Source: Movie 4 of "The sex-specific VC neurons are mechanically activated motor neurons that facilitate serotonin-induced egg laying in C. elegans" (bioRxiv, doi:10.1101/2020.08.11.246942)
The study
The authors switch neurons and muscles of the egg-laying circuit on or off in freely behaving adult hermaphrodite worms, and record calcium activity, muscle contraction and egg laying to learn what each cell type does.

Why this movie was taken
It accompanies experiments in which the vulval muscles are stimulated directly with light, rather than through the neurons that normally drive them. The worm expresses the light-gated channel Channelrhodopsin-2 in the vulval muscles (ceh-24 promoter; lite-1 mutant background; the exact strain is not stated for this movie). A printed label says blue light is on from the start of the recording. This is a single-panel brightfield view, with no fluorescent marker or colour code; the methods describe infrared illumination and a 20X objective. The vulva is labelled in the opening frame, and other text labels are printed on the movie. Worms were imaged about 24 h after the late L4 stage. Blue light lasted 3-5 min in these experiments; the frame interval, playback speed and scale are not given.

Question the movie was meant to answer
What happens at the vulva during light stimulation of its muscles, when, and what is the body's posture and movement at those times?

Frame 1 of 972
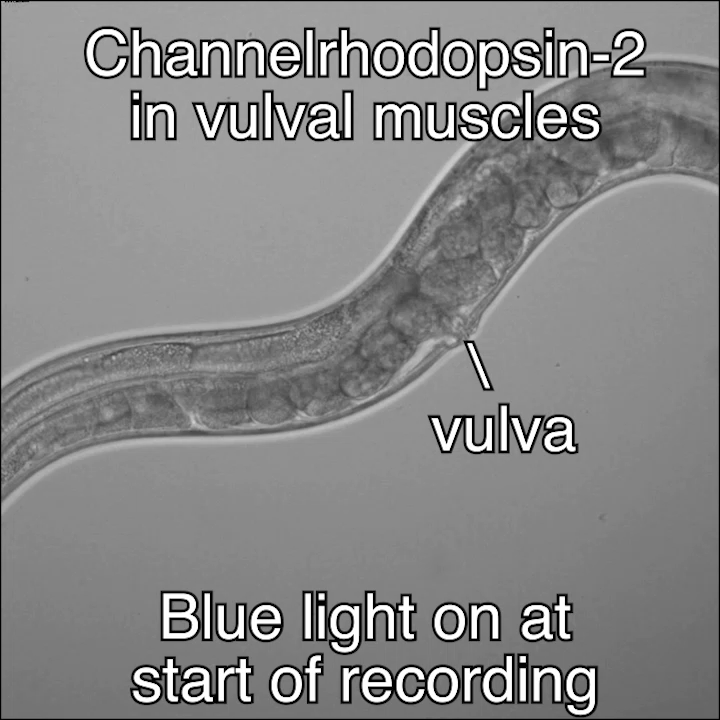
The egg-laying apparatus is at rest: the vulva appears closed, with no egg in its opening or outside the worm nearby. Fertilised eggs crowd the uterus on both sides of it, so there is plenty to lay and any failure to lay would not be for lack of eggs. The granular intestine runs along the dorsal side, and blocky cells farther along one gonad arm are probably oocytes.

From other work, the vm1 and vm2 vulval muscles pull the slit open. HSN neurons promote the active egg-laying state, VC neurons synapse on vm2, and eggs are released when the muscles contract together. Between active phases, the muscles mostly twitch weakly, in time with locomotion.

Here, Channelrhodopsin-2 should let cations into the vulval muscles under blue light and depolarise them without first requiring neuronal drive. The test is whether this is enough for full opening and egg release, or whether body movement still gates when the muscles contract.

The light is labelled as already on, yet no strong contraction is evident. The vulva lies near the transition between opposite body bends, with the ventral side concave on one side of it and convex on the other. One frame cannot show the direction of travel.

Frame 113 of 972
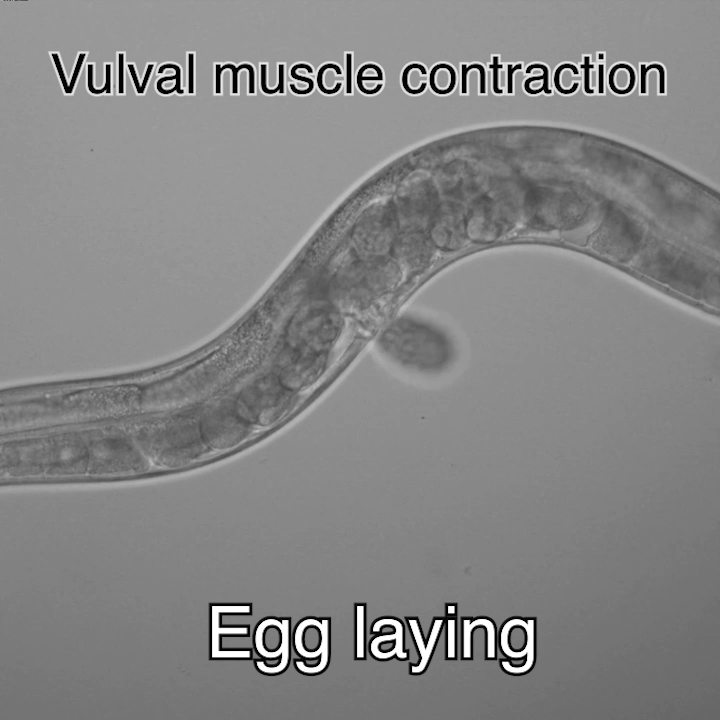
The vulval muscles have now driven a full egg-laying event: an egg that was not outside before lies just beyond the vulva. The uterus next to the slit has rearranged too, with folded tissue where an egg was pressed against it, so that egg is probably the one released. The passage was very quick, since just two frames earlier the egg was still inside. The printed label marks a vulval muscle contraction. Channelrhodopsin-2 current probably brought vm1 and vm2 to threshold together, opening the slit enough for the packed uterus to push the egg out.

The opening titles sit on a held still, so the delay before release cannot be measured. Once the worm moves, the egg appears within about 40 frames, just as the vulva crosses from ventral convexity toward the ventrally concave bend. In unstimulated worms, vulval muscle calcium transients with egg release also start after the ventral side has been most relaxed and as it begins to shorten (PMC5142809). The match fits posture-dependent gating of the stimulated muscles, but one event cannot exclude slow build-up of depolarisation or a contribution from HSN or VC.

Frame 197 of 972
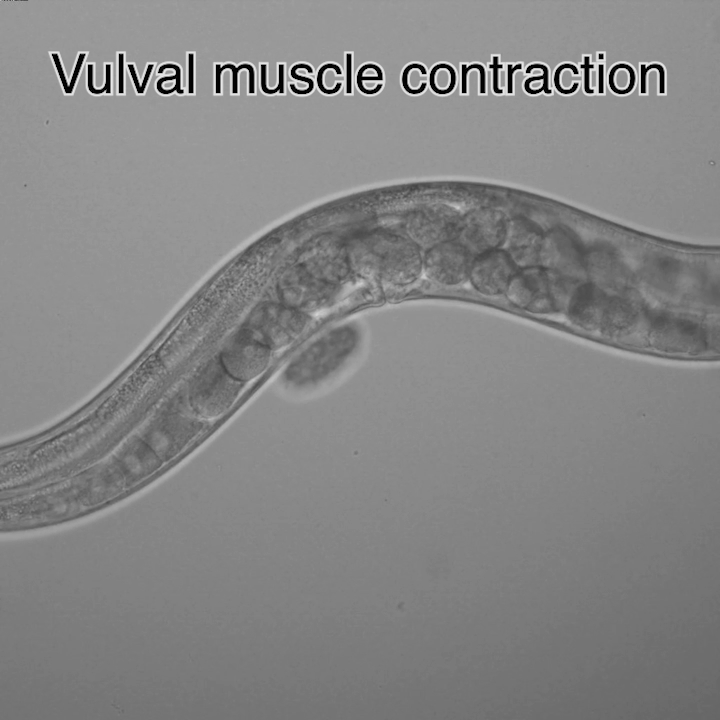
The vulval muscles apparently remain contracted, but the system releases no second egg. The label still marks contraction, and the vulval lips form a small puckered notch, while the large egg directly above stays in the uterus. A clear gap persists beside the passage, so the remaining eggs have not refilled the space there. Continued Channelrhodopsin-2 current probably sustains the muscle tone, but holding the slit partly open differs from the stronger opening, with an egg aligned in it, that release needs.

The worm almost stops for some 20 frames right after the egg leaves, while the egg swings flat against the ventral surface, and then slides slowly on past it. VC neurons are known to slow locomotion around egg release (PMC5142809), so VC activity may be behind the pause, but nothing here reports it.

The vulva, near the bend transition at release, then moves well into the ventrally concave bend. Ventral shortening should favour vulval muscle contraction, yet no egg follows, so this posture is not sufficient even under stimulation. Poor egg alignment or incomplete opening could explain that; brightfield cannot separate them, nor show muscle calcium.

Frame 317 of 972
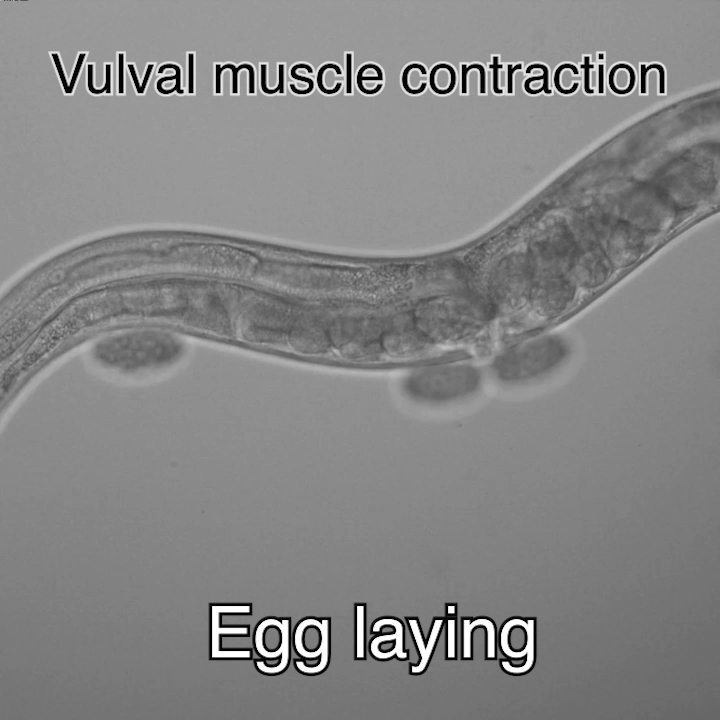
The vulval muscles and the loaded uterus now turn sustained contraction into egg laying. Two new eggs lie just outside the vulva, one on each side of it, while the first remains farther back along the body. As the worm slides on, the vulva leaves the ventrally concave bend, straightens and goes well into a ventrally convex one. Its lips part into a distinct gap beneath a large egg, which sits over the opening for 20 frames or more without leaving. Then that egg deforms into the passage and both eggs are out within about two frames. The egg-laying label comes on some 50 frames before they appear, so it does not time the exit.

An aligned egg over a parted slit was therefore not enough at first. Channelrhodopsin-2 current probably kept the muscles tense until further ventral lengthening widened the slit or raised the pressure on the eggs past a limit, and once one went, the second followed with it. Brightfield cannot separate these from a burst of stronger muscle force or neuronal feedback. The worm shows no pause around this double release.

This weakens my earlier suggestion that ventral shortening sets release: under stimulation, these eggs left during ventral lengthening, with the ventral side nearing its most stretched.

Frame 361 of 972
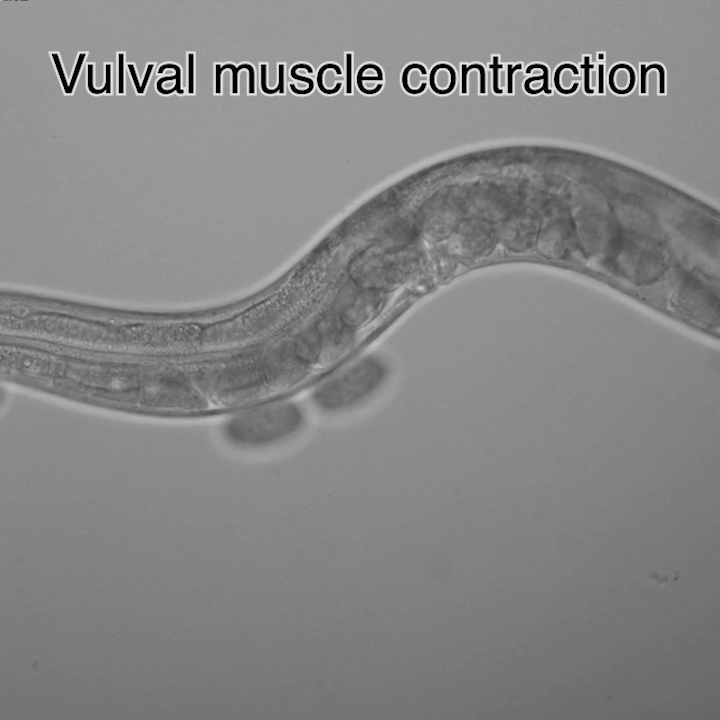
The vulval muscles probably stay contracted, but the laying bout has ended for now: no further egg leaves. Just after the double release the passage stands open and empty. The lips are parted and a clear channel runs from the uterus to the slit while the vulva is in the ventrally convex bend. The channel then narrows to a line and the lips come together as the body straightens, although the contraction label persists after the egg-laying label ends.

The worm keeps sliding along its path, leaving all three eggs on the substrate. The vulva crosses the transition and reaches the edge of a ventrally concave bend already formed by the body ahead. The passage thus closes as the ventral side shortens, probably because ventral body-wall shortening presses it shut against Channelrhodopsin-2-driven tone. A change in vulval muscle force would look the same.

Supply is not exhausted: embryos still lie on both sides of the passage, but none enters it while it is open. Incomplete opening therefore cannot explain the whole silence. The last two releases probably emptied the space at the slit, and an egg must be moved into line before the next expulsion.

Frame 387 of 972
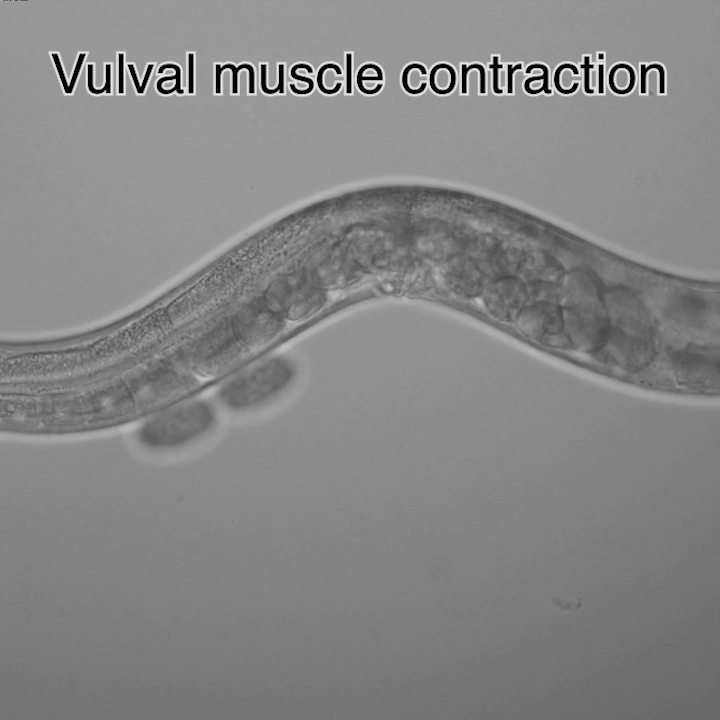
The vulval muscles probably stay contracted, but the circuit still lays nothing as the body carries the vulva to about the deepest part of the ventrally concave bend. The contraction label persists, the last trace of the clear channel closes, and the lips form a small puckered notch with no wide gap or egg within it. Here, ventral body-wall muscle should be near its shortest. In unstimulated worms, weak vulval twitches cluster toward this phase, whereas contractions that release eggs begin earlier, while the ventral side is still more relaxed (PMC5142809). Silence at the deepest bend is therefore not surprising, even with Channelrhodopsin-2 current.

Eggs are still available, and embryos in the uterus ahead of the vulva stay rounded and crowded. They travel with the body at roughly the same distance from the slit, and folded tissue still lies beside the passage. This is compatible with release waiting for an egg to be brought into line, though the closed slit could produce the same result. The worm slides smoothly onward, leaving the two newer eggs progressively farther behind the vulva.

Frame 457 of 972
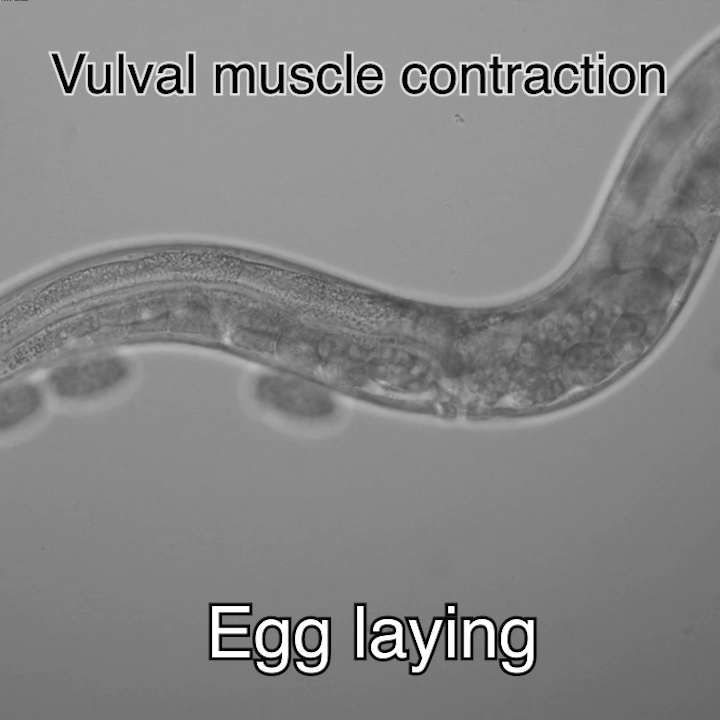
The stimulated vulval muscles and loaded uterus expel a fourth egg, after the vulva has left the deepest part of the ventrally concave bend. The egg-laying label comes on while the vulva is still in that bend. The egg itself appears only as the vulva nears the transition toward ventral convexity, first standing end-on at the slit, then swinging flat and being left behind.

The worm stops abruptly as the egg emerges and even slips back slightly for about ten frames, with the egg still end-on, before crawling on at its former speed. A halt also followed the first egg. VC neurons are known to slow locomotion around egg release (PMC5142809), so they may link vulval opening to this pause; the movie does not report their activity.

This is the second release bout during ventral lengthening, although it comes earlier in that phase than the double release. The concave phase did not release an egg at its peak, but may have primed the muscles or aligned an egg shortly before exit. Relaxing ventral body-wall muscle could then let the vulva open wider under steady Channelrhodopsin-2 current, though this is a guess.

Now in the convex bend, the lips are parted by a narrow cleft. An embryo lies in the uterus close to the passage on the trailing side, but no further egg has followed.

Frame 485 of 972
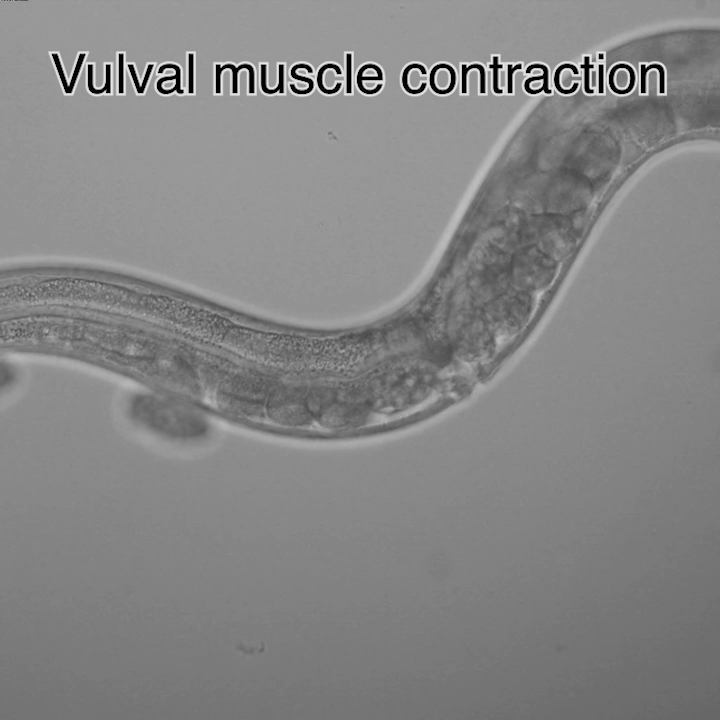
The vulval muscles probably stay contracted, but this laying bout ends at one egg: the egg-laying label goes off, the contraction label persists, and nothing more leaves. The vulva passes through the ventrally convex bend, where ventral body-wall muscle should be longest, and slides toward the transition into the ventrally concave bend already formed by the body ahead. Over that passage, the narrow cleft between the lips becomes a less distinct notch, suggesting weaker opening, although tilt of the slit could contribute.

Ventral lengthening is therefore not sufficient for release either, even under Channelrhodopsin-2 current. So far releases under stimulation do not share one fixed posture: the fourth egg left soon after the deepest concavity, the second and third with the ventral side well stretched, and the first at the opposite transition.

Supply does not explain the pause. Embryos remain on both sides, and the one closest to the passage on the trailing side keeps about the same distance from the slit. It is near but not lined up with the opening, so alignment or incomplete opening probably still limits release.

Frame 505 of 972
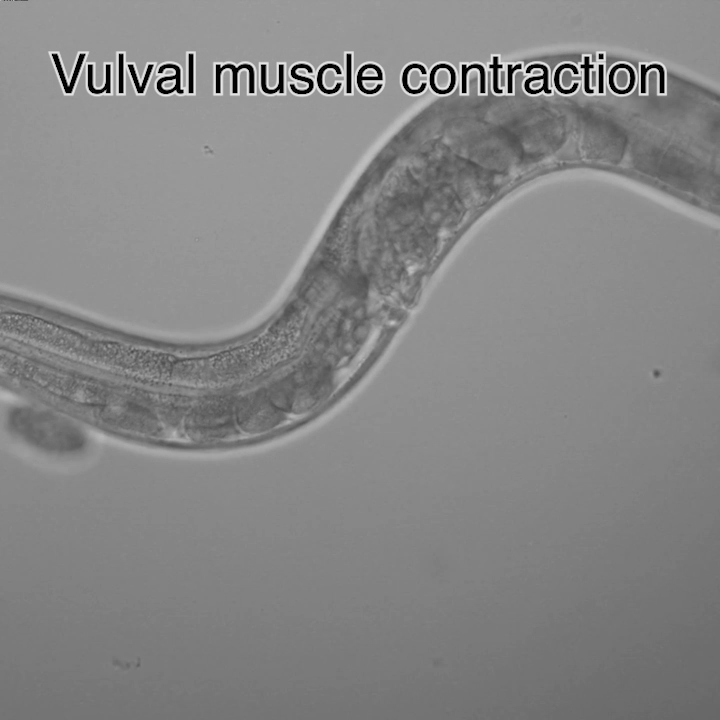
The vulval muscles probably stay contracted but release nothing as the vulva travels from ventral convexity, through a nearly straight stretch, to the edge of the next ventrally concave bend. The contraction label persists and the lips keep a small notch, with no wide gap or egg between them. The latest egg stays on the substrate and falls farther behind.

The previous cycle was also silent at this phase, but the first egg left at about this same transition. Under steady light the output is therefore intermittent rather than continuous, without being tied to one posture. Body bending, together with how recently the space at the slit was emptied, probably sets when Channelrhodopsin-2-driven tone becomes expulsion.

The uterus offers little sign of reloading yet: the embryo on the trailing side, with its cells visible as rounded granules, keeps nearly the same distance from the slit, and the tissue beside the passage remains folded. If passage through concavity primes release, the coming bend is the next test.

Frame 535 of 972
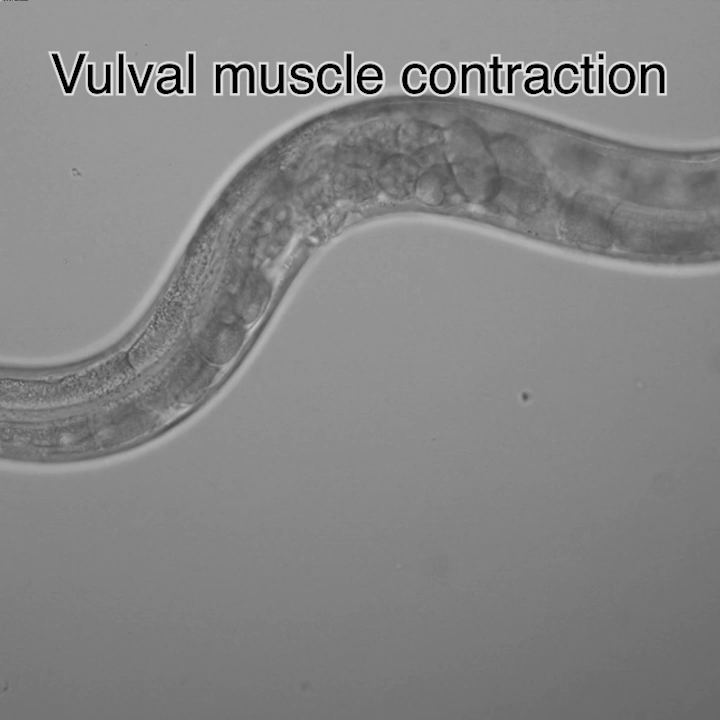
The vulval muscles probably stay contracted without opening the slit enough to lay, as the worm slides forward and carries the vulva from the straight stretch into the near side of the ventrally concave bend. The contraction label persists, the lips remain a small puckered notch, and no egg occupies it. The bend's deepest part is still ahead.

The loaded uterus does change shape. On the trailing side, the smooth embryos move nearer the slit, and the clear gap between them and the vulva shortens by perhaps a quarter. Ahead of it, a large embryo turns from lying along the body to standing across it, and rounded embryos crowd toward the ventral wall. Ventral body-wall shortening probably squeezes the eggs together, although rolling of the body could add to this appearance.

This gives modest support to concavity as a loading phase that precedes release. Passive crowding alone could explain it, because no egg has yet entered the passage.

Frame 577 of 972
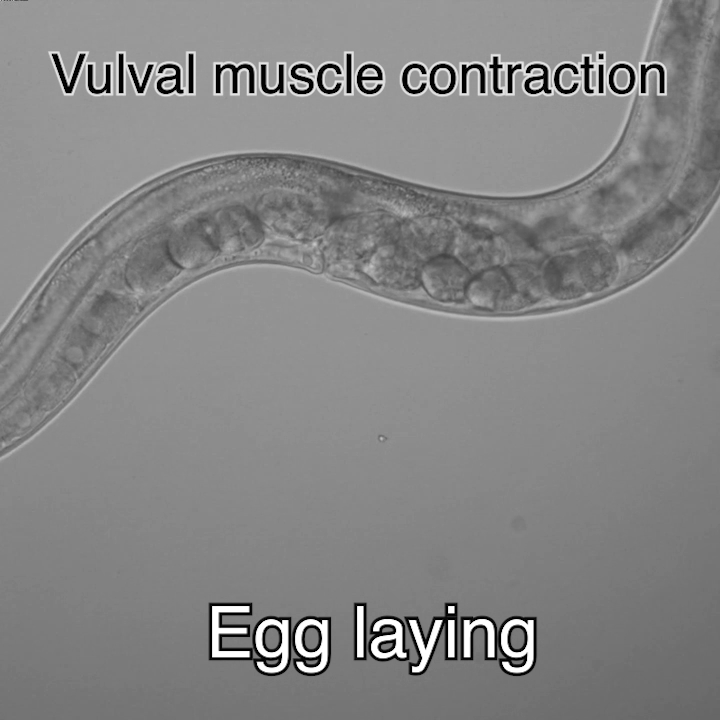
The vulval muscles and uterus look set for another release as the vulva passes the deepest part of the ventrally concave bend and nears the transition to convexity, but no egg is outside yet. The egg-laying label comes on around the deepest bend, and again runs ahead of any visible egg, as it did in all three earlier labelled bouts, so it forecasts the event rather than timing a muscle response.

The vulval lips now form a small rounded protrusion, and a large granular mass, probably an egg, sits against the passage on its leading side. The sharper focus at the end makes these outlines clearer, so some of this apparent change may not be movement. The nearest embryos on the trailing side show no clear further approach, so if an egg is being loaded, it probably comes from the leading side.

This is the phase that preceded the fourth egg. A plausible reading is that concavity crowds eggs against the passage while Channelrhodopsin-2 current keeps the muscles tense, and relaxing ventral body-wall muscle then lets the slit open. An egg emerging during ventral lengthening would support it.

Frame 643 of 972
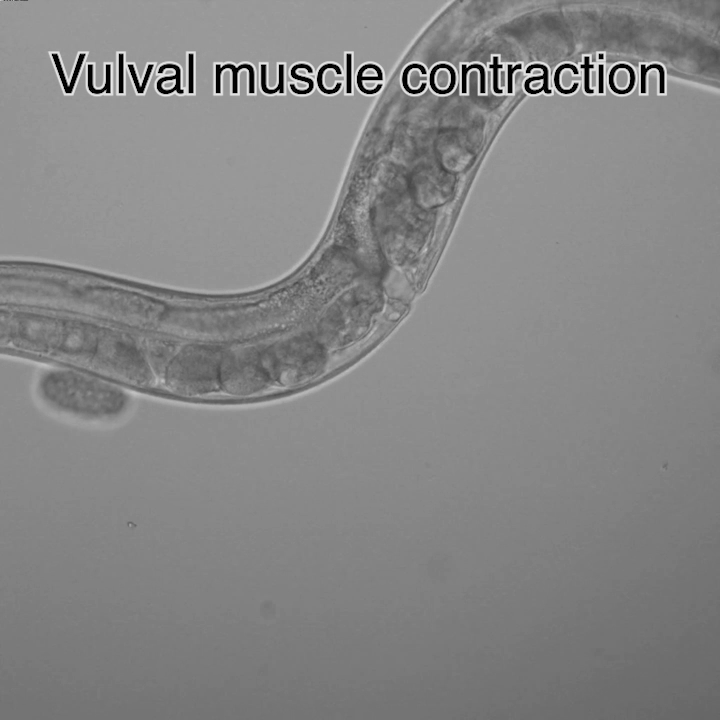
The vulval muscles and loaded uterus expel a fifth egg, as my last note predicted. The egg passes within about two frames, going from not yet outside to lying free as the vulva crosses from ventral concavity toward convexity, and the worm briefly drops to about half its speed. This is the third successive labelled bout with release during ventral lengthening, and it is close in posture to the fourth egg; the double release came later in that phase. The granular mass on the leading side looks less bulky afterward, so the egg may have come from there, but its path cannot be traced.

The vulva then stays open through the convex bend: its lips are clearly parted around an empty, clear passage, yet no egg follows. Here lack of an egg in line explains the silence better than incomplete opening. Channelrhodopsin-2-driven tone, helped by ventral stretch, probably holds the slit apart.

As the vulva leaves convexity, the cleft narrows and the laying label ends. Embryos remain on both sides, with a clear pocket between uterus and slit, so the passage has not reloaded.

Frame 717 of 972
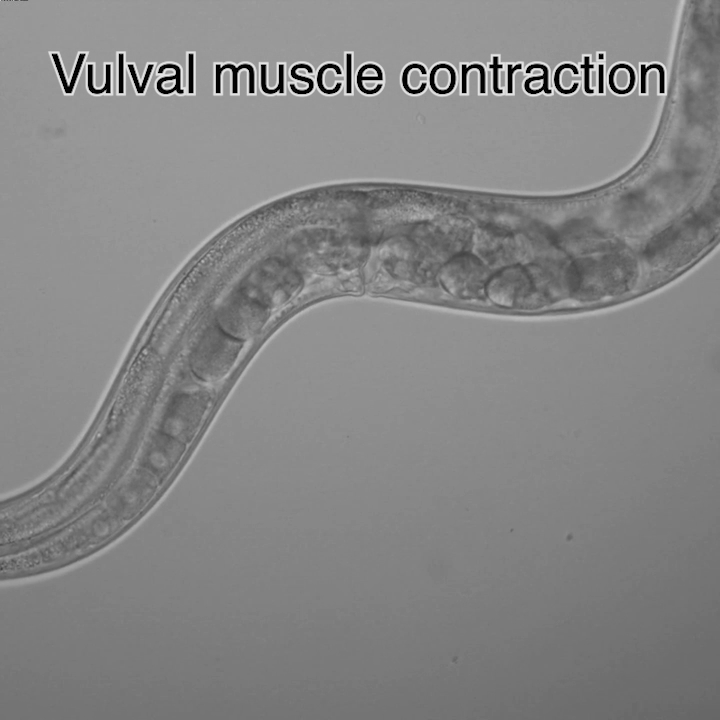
The stimulated vulval muscles hold their tone but lay nothing as the vulva passes through the ventrally concave bend and out toward the next convex one. The contraction label persists, no laying label appears, and no new egg is outside or between the lips. In the previous cycle the laying label was already on by about this phase.

The uterus nevertheless moves back in around the passage. The clear pocket above the slit, still broad on entering the bend, narrows steadily to little more than a line, with granular embryos now flanking it on both sides. The gap between the lips also shrinks to a small notch. Ventral body-wall shortening probably squeezes the two uterine arms together while reducing the slit's opening, although slight rolling could exaggerate this.

This strengthens the case for concavity as a crowding phase, but crowding is not loading: neither embryo has entered the passage. The coming ventral lengthening will test whether close embryos plus Channelrhodopsin-2-driven tone are enough for release.

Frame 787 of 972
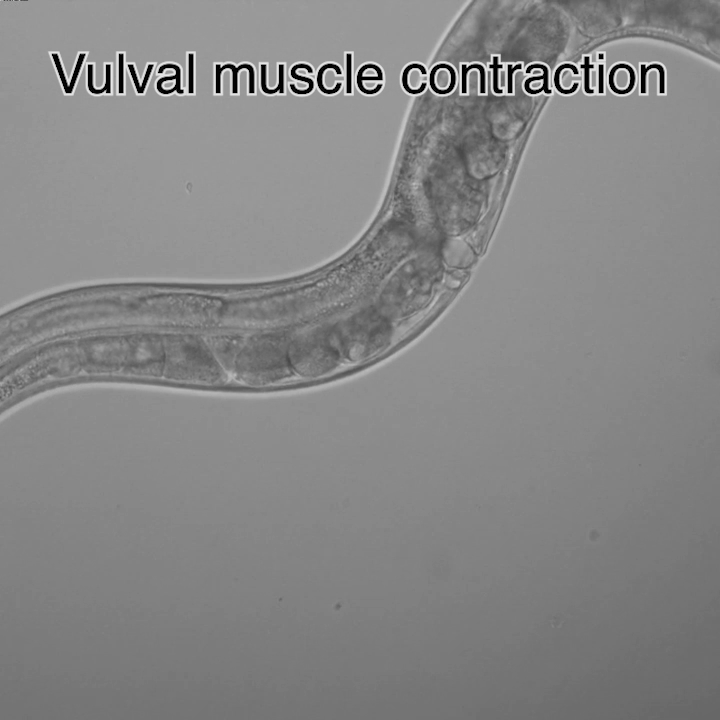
The vulval muscles hold the slit open through ventral lengthening, yet the uterus delivers no egg. The vulva leaves ventral concavity, passes through the convex bend and starts toward the next transition with only the contraction label showing. As the ventral side lengthens, the thin line above the slit spreads into a wedge and then a rounded clear pocket, and the lips part. Granular embryos border this space on both sides, but neither enters it.

This answers the test from my last note: close embryos, Channelrhodopsin-2-driven tone and ventral lengthening together are not enough. The earlier link therefore describes when release can occur, not a guaranteed result of each bend. The empty passage suggests that the limiting step here is getting an egg into line. Ventral stretch probably draws the flanking embryos apart while it helps open the slit, undoing the crowding produced in concavity. Too little pressure on the embryos, or a missing neuronal contribution, could also explain the failure; brightfield cannot distinguish these.

